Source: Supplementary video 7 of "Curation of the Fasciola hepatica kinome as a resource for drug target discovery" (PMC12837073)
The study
The authors catalogue the protein kinases of the liver fluke Fasciola hepatica, then test small-molecule kinase inhibitors, with triclabendazole as reference drug and DMSO as solvent control, on immature and adult flukes cultured for up to three days at 37 °C. Every 24 h, worms are viewed under a stereo microscope at 10x magnification and their motility is scored from 0 (no movement even after mechanical stimulation with forceps) to 3 (normal movement).

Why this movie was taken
It is one of a set of reference clips illustrating the motility scale. It shows immature flukes, of an Italian strain, harvested from rat livers four weeks after infection. Two worms are in view, in a single panel. There is no fluorescent marker; the worms appear dark against a pale background. The treatment and time in culture of these worms are not stated. The clip has 76 frames; no clock or scale bar is visible, and the frame interval and scale are not given.

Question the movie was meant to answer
Do these flukes move during the clip and, if so, how much, how often and in which part of the body?

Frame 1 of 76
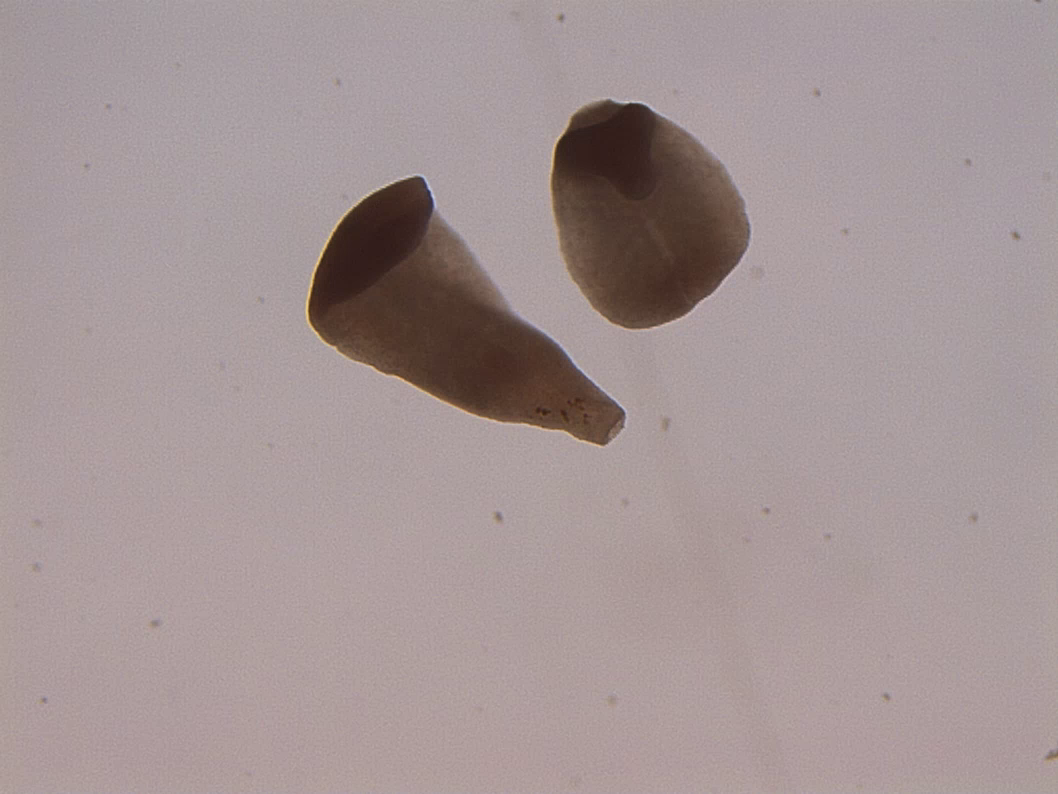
These are two immature liver flukes taken from the stage that tunnels through and feeds on liver tissue. In Fasciola generally, a living syncytial tegument covers layers of circular, longitudinal and diagonal muscle, which work against the soft, incompressible body. Circular contraction lengthens the worm and longitudinal contraction shortens it, while the oral and ventral suckers grip and a branched gut takes in food. Nerves coordinate these muscles, and kinases help regulate signalling and contraction, so lost motility is a useful, though unspecific, readout of drug injury. The clip asks how much of this neuromuscular activity remains.

The two worms hold different postures. One is elongated and tapers to a narrow end with a pale, cup-like tip, probably the anterior end with its oral sucker; dark specks just behind it may be pigmented gut contents. Its broad end is curled over, so light crosses two thicknesses of body and the overlap looks darker. The other is short and rounded, with a folded flap at one end and a faint pale midline streak, perhaps the excretory canal. Both outlines look largely intact, without obvious gross disruption. The folding could reflect active muscle tone, sustained contraction or passive curling, and one frame cannot separate these or show whether either worm is moving.

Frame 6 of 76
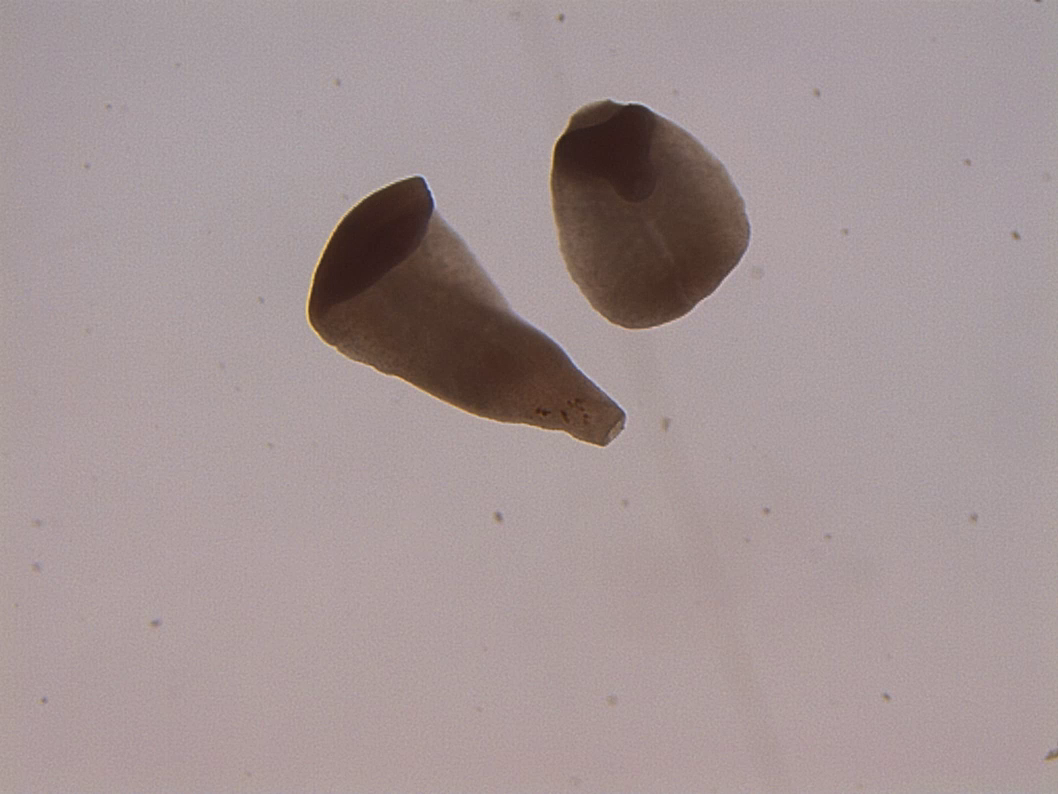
The rounded fluke begins to move the end folded over its body. From about frame 5 the rounded tip of this flap slides further over the trunk, by roughly a twentieth of the flap's width by frame 6, while the crest of the fold is just starting to be drawn in. The rest of its margin and its midline streak stay put. The flap's taper suggests it may be the anterior cone bent back over the body, which in Fasciola is a muscular, mobile region carrying the oral sucker. A local contraction that tightens the bend would shift it in this way without engaging the trunk.

The movement is very small so far, and it needs to continue before it counts firmly as motility. Passive settling would be the main alternative.

The elongated fluke makes no clear movement. Its curl is unchanged, and its narrow tip sits at most a hair further out, too little to call probing. Neither worm travels, and no peristaltic wave crosses either trunk.

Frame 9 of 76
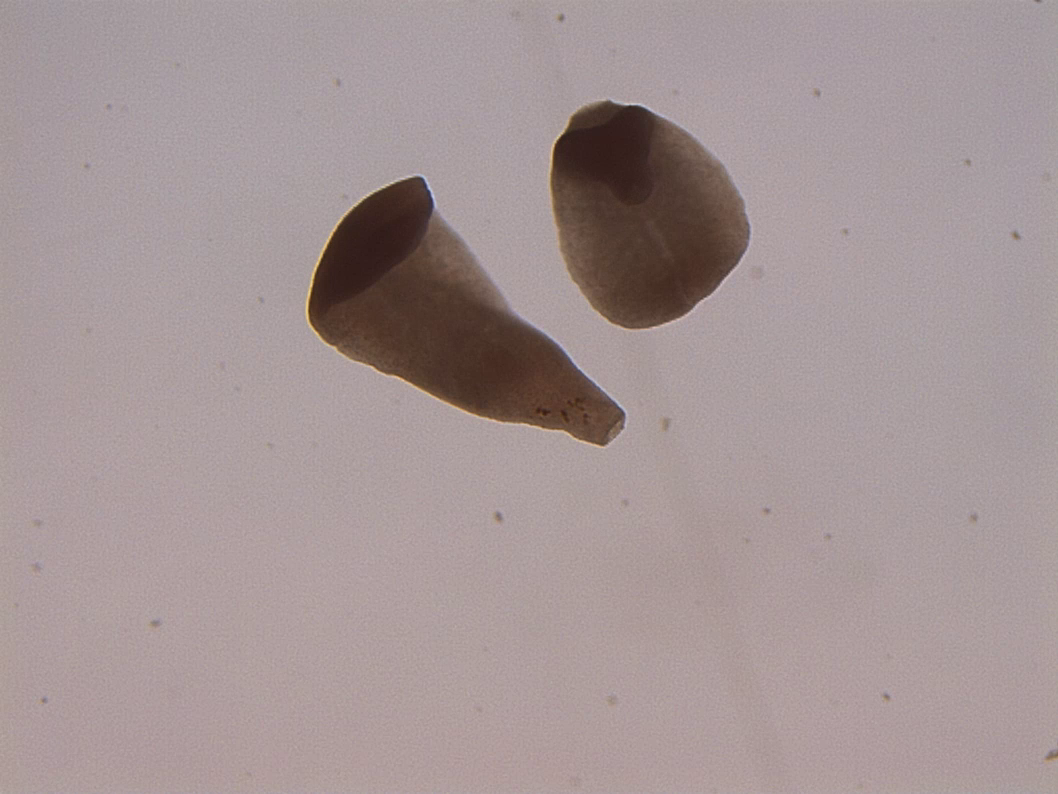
The rounded fluke is moving its presumed anterior cone. The flap tip, which had begun to slide over the trunk by frame 6, goes on advancing in the same direction and has now gained more than a tenth of the flap's own width since the start. It also swings toward the elongated worm, and the crest of the fold is drawn in as it does so. Advance, swing and tightening of the bend together fit a local contraction on one side of the cone, with no wave spreading into the trunk, whose hind margin and midline streak hold still.

The tip looks blunter and darker because a little more of the cone now overlaps the body.

The elongated worm shows nothing comparable. Its curl and speck pattern are unchanged, and the slight forward set of its tip has gone again. At least the rounded worm therefore probably has working muscle, although the movement is confined to one end and small.

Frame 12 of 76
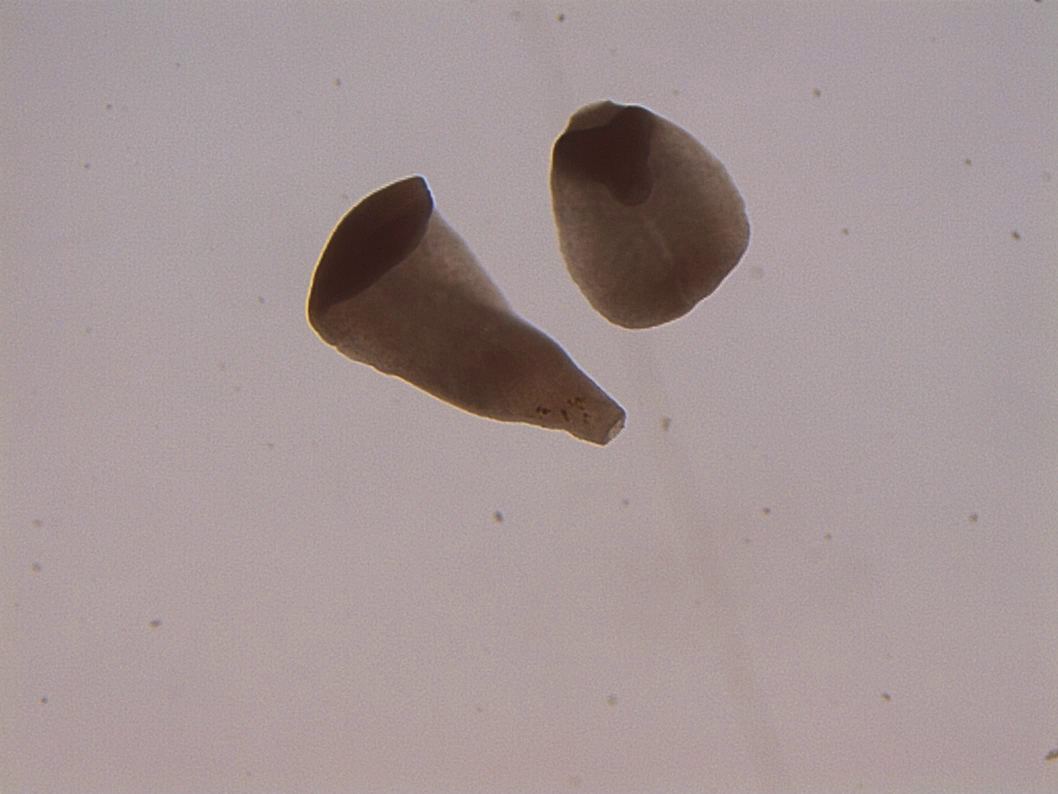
The rounded fluke continues the same stroke of its presumed anterior cone, now more slowly. The flap tip gains a little more reach, so it lies about a sixth of its own width further over the trunk than at the start, and it stays swung toward the elongated worm. The crest of the fold is drawn in further. A movement that keeps its direction over several frames and then slows is what a contraction approaching its end would look like. The trunk behind the fold and the midline streak do not follow.

The elongated worm may be starting to move as well. Its narrow end, with the presumed gut specks in it, leans very slightly toward the rounded worm while its broad, curled end stays fixed. The specks shift along with the wall around them, so this is tissue bending and not gut contents being pushed. It is tiny and needs to grow.

Neither worm travels. The rounded worm, at least, no longer looks dead, though what it does is local and weak.

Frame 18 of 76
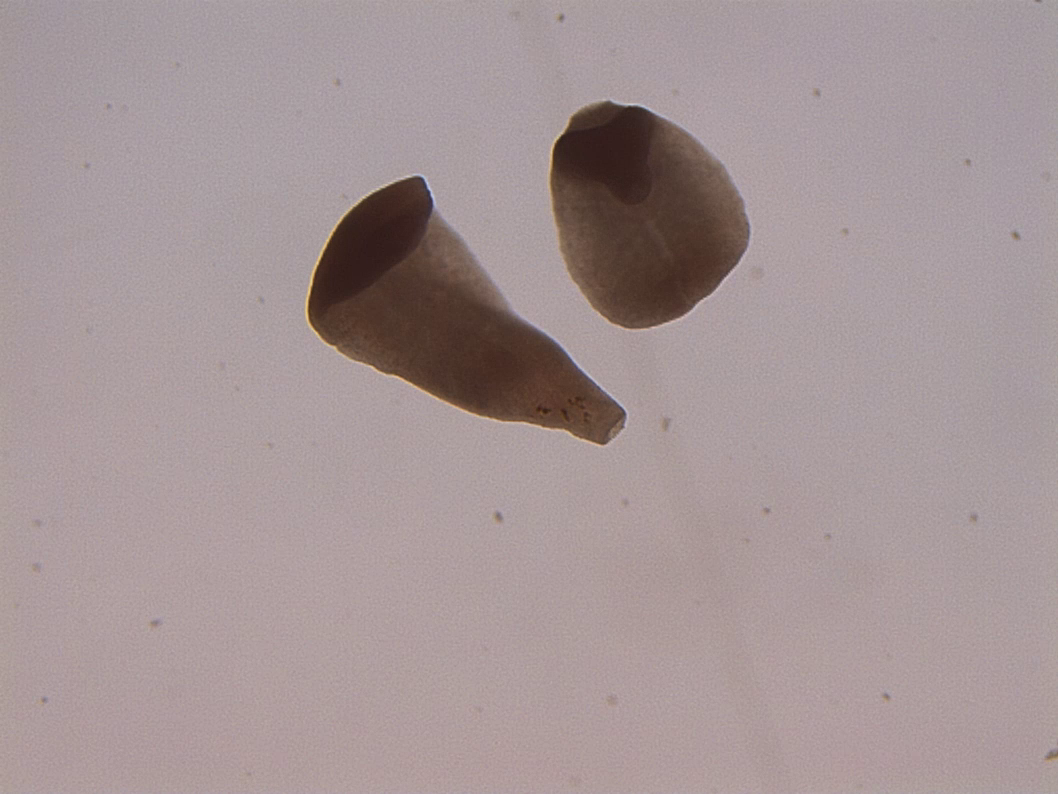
The rounded fluke's presumed anterior cone reaches the end of its stroke and begins to give way. The flap extends furthest over the trunk at about frames 13 and 14, then slips back slightly, while it stays swung toward the elongated worm and the crest of its fold remains drawn in. This looks like a contraction that is held and then slowly eased.

The elongated fluke is bending its narrow anterior end. The cone leans a little further toward the rounded worm, its two edges shifting together and the specks moving with them, so the cone is displaced without a change in its width. Longitudinal muscle shortening on one flank would bend it this way. The broad curled half does not take part, and the pale cup shows no clear opening or closing.

Both worms are thus active only at the presumed anterior end. In other trematodes this forebody has the denser musculature and does the locomotory work, while the hindbody contracts little (PMC4571110), so movement may be weakest where muscle is least developed.

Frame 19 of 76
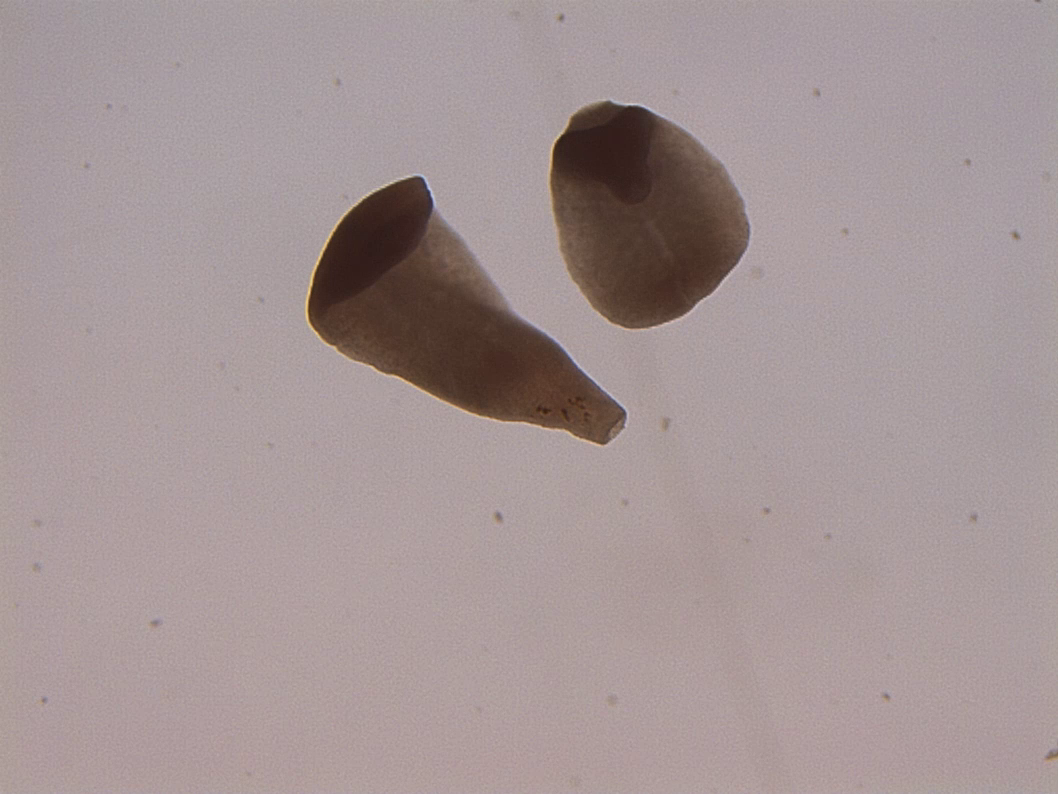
Both flukes hold nearly the same pose across this single-frame step. The rounded worm's presumed anterior cone stays swung toward the elongated worm and slips back by only a trace, in line with the slow easing since its furthest reach. The elongated worm's narrow end keeps its slight lean toward the rounded worm, with the specks carried along in it.

One step is too short to show more. The held lean in each worm does indicate that the cones keep a changed posture for several frames and do not flick back at once, as slow muscle tone would. No wave enters either trunk, and the midline streak of the rounded worm keeps its course, so nothing here reports filling or emptying of an excretory canal.

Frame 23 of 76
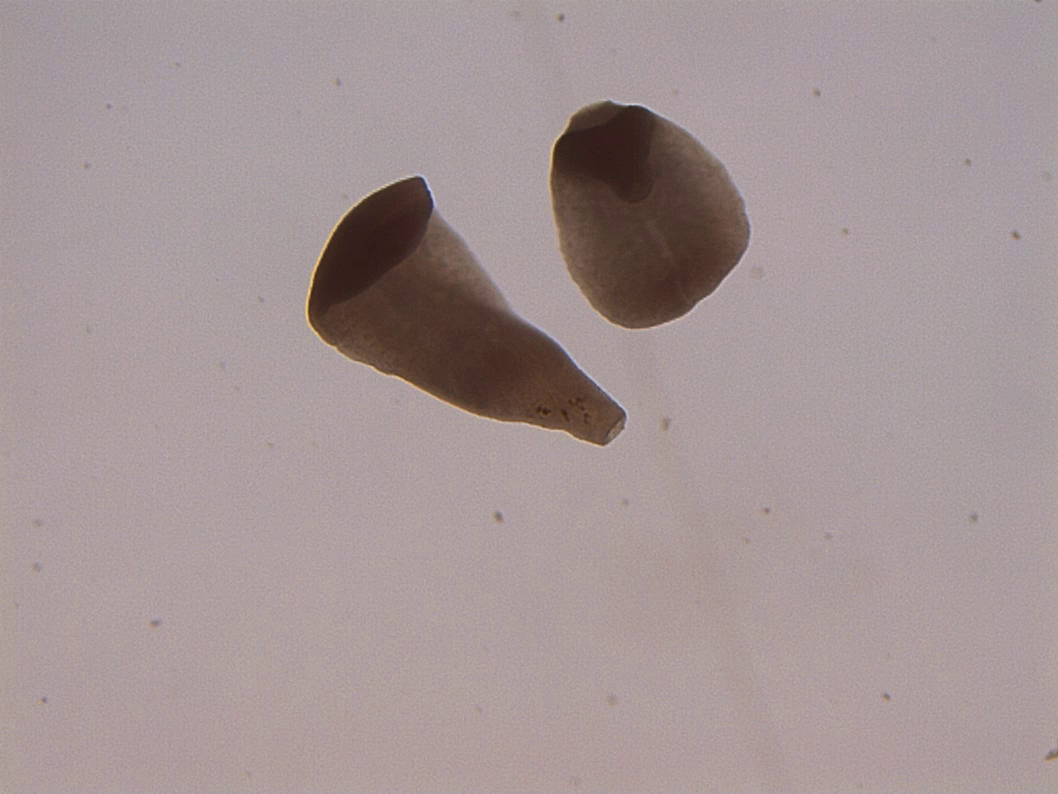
The elongated fluke straightens its anterior end again. The lean toward the rounded worm peaks around frames 19 and 20 and has largely gone by frame 23, while the rim of the presumed oral sucker sits very slightly further out than before. The specks follow the wall back. A bend that comes and goes, with the tip creeping forward as it unbends, fits one flank of longitudinal muscle relaxing, though the forward shift is well under one per cent of body length.

The rounded fluke goes on easing its presumed anterior cone. The flap slips back a little more over these frames but is still partly extended and still swung toward the elongated worm.

The two trunks do not take part. The cones move and reverse in different worms at different times, which argues against a jolt to the dish and for muscle in each worm acting on its own.

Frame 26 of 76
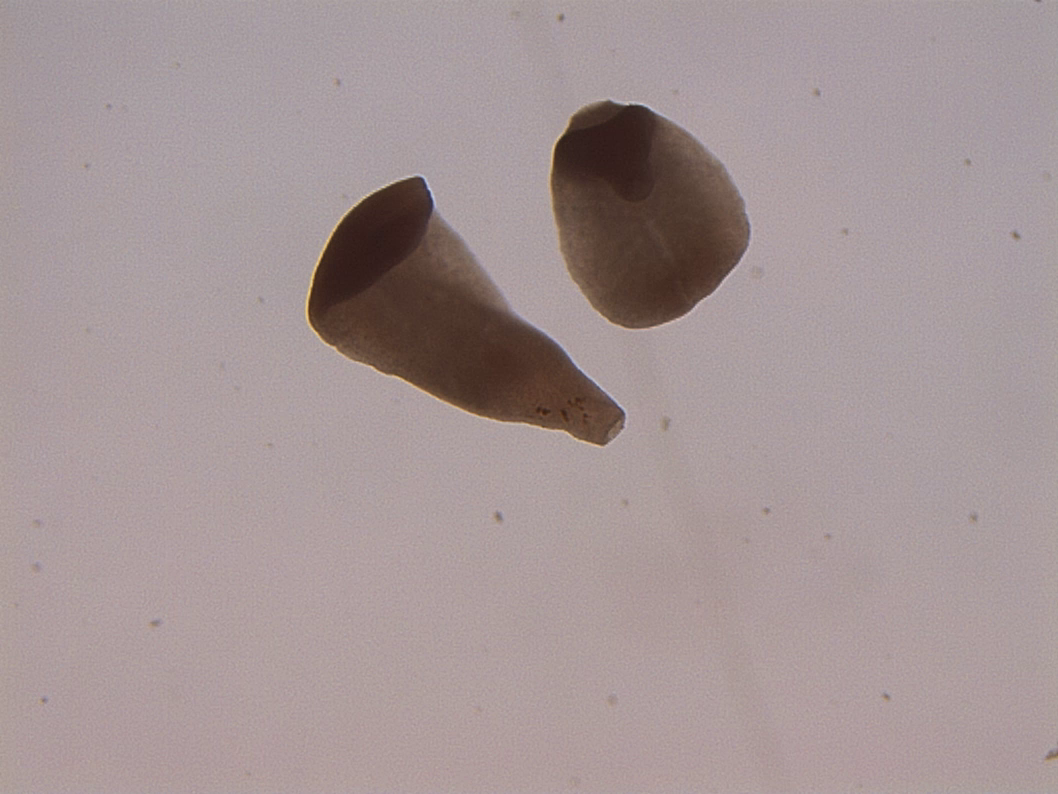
The rounded fluke starts to withdraw its presumed anterior cone. Between frames 25 and 26 the flap tip draws back over the trunk and swings away from the elongated worm, having held an eased but extended position until then. The image is redrawn at that step, which may make the onset look more sudden than it was, but the edge itself has changed place. Longitudinal muscle shortening the cone, or release of the bend at its base, could each do this. The crest of the fold is moving back out, which favours release of the bend.

The elongated fluke's narrow tip sits slightly further back than at frame 23 and its cone is nearly straight again, so its small forward set is being undone.

Both trunks stay still. The rounded worm has now made most of one cycle of extension and return, limited to one end.

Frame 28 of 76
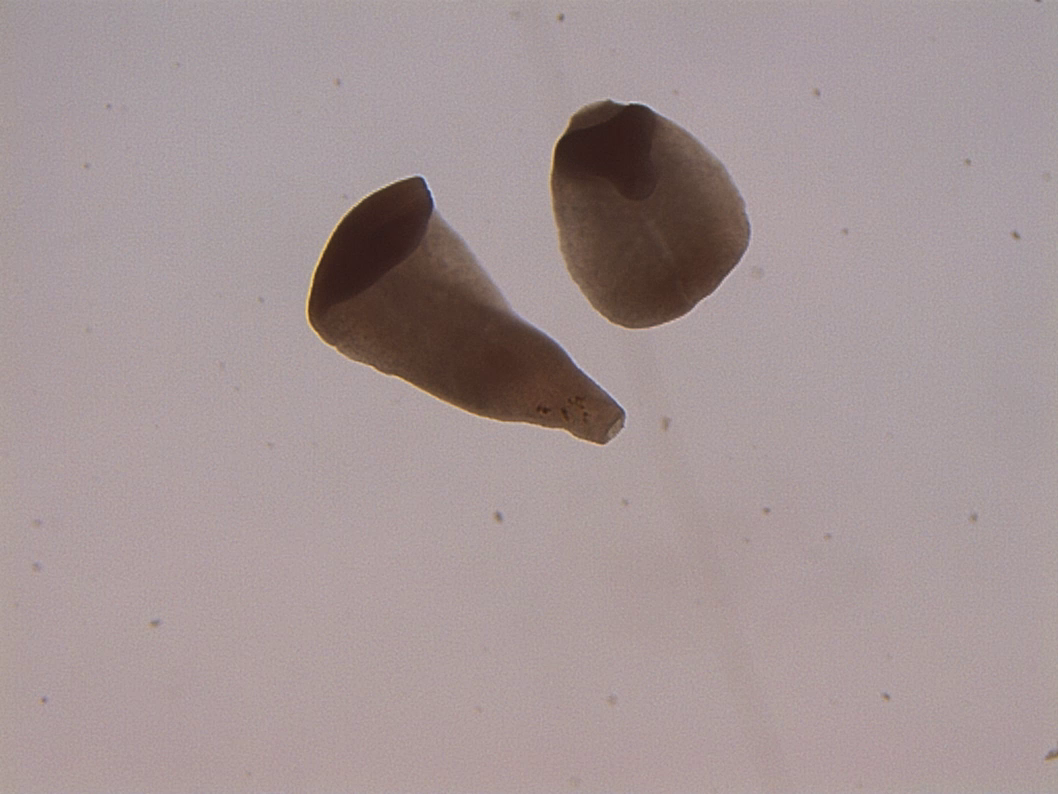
The rounded fluke completes the withdrawal of its presumed anterior cone. By frame 28 the flap is almost back to its starting reach over the trunk, its tip has swung across from the elongated worm's side to its starting line, and the crest of the fold has moved most of the way out again. This closes one full extension and return. Because it is reversible, it is hard to explain by settling or decay of dead tissue.

The elongated fluke begins a second and faster bend of its anterior end. The cone leans toward the rounded worm again, both edges shifting together with the specks carried along, and the tip draws back slightly. Longitudinal muscle contracting mainly on the flank nearer the rounded worm would both bend and slightly shorten the cone.

The broad, curled half of this worm and the hind trunk of the other do not take part. Motility is present in both worms, but weak and restricted to the presumed anterior end.

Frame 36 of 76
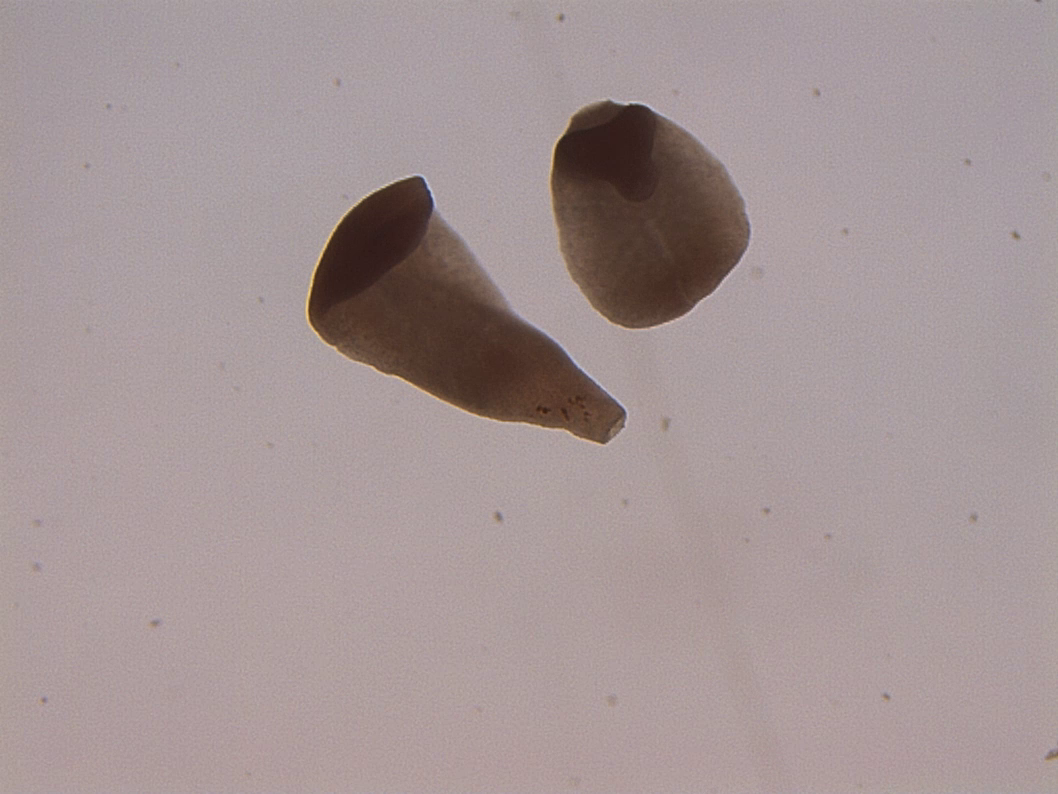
The elongated fluke makes its largest bend so far. Its anterior cone leans further toward the rounded worm, greatest at about frames 33 to 35, and has only just begun to straighten by frame 36. At its peak the tip lies aside by about a twenty-fifth of the cone's width, with the specks moving together with the wall. The tip is drawn back at first and then creeps partly forward, so the rim that looks further out from frame 33 is recovering and not newly protruding. This is a slow, one-sided contraction that reaches back through roughly the anterior third and stops there.

The rounded fluke's presumed anterior cone now leans slightly the other way, away from the elongated worm, and its reach over the trunk recovers only a little.

Each worm holds its fold or curl, so whatever keeps these postures, active tone or stiff tissue, is separate from the muscle working at the tip.

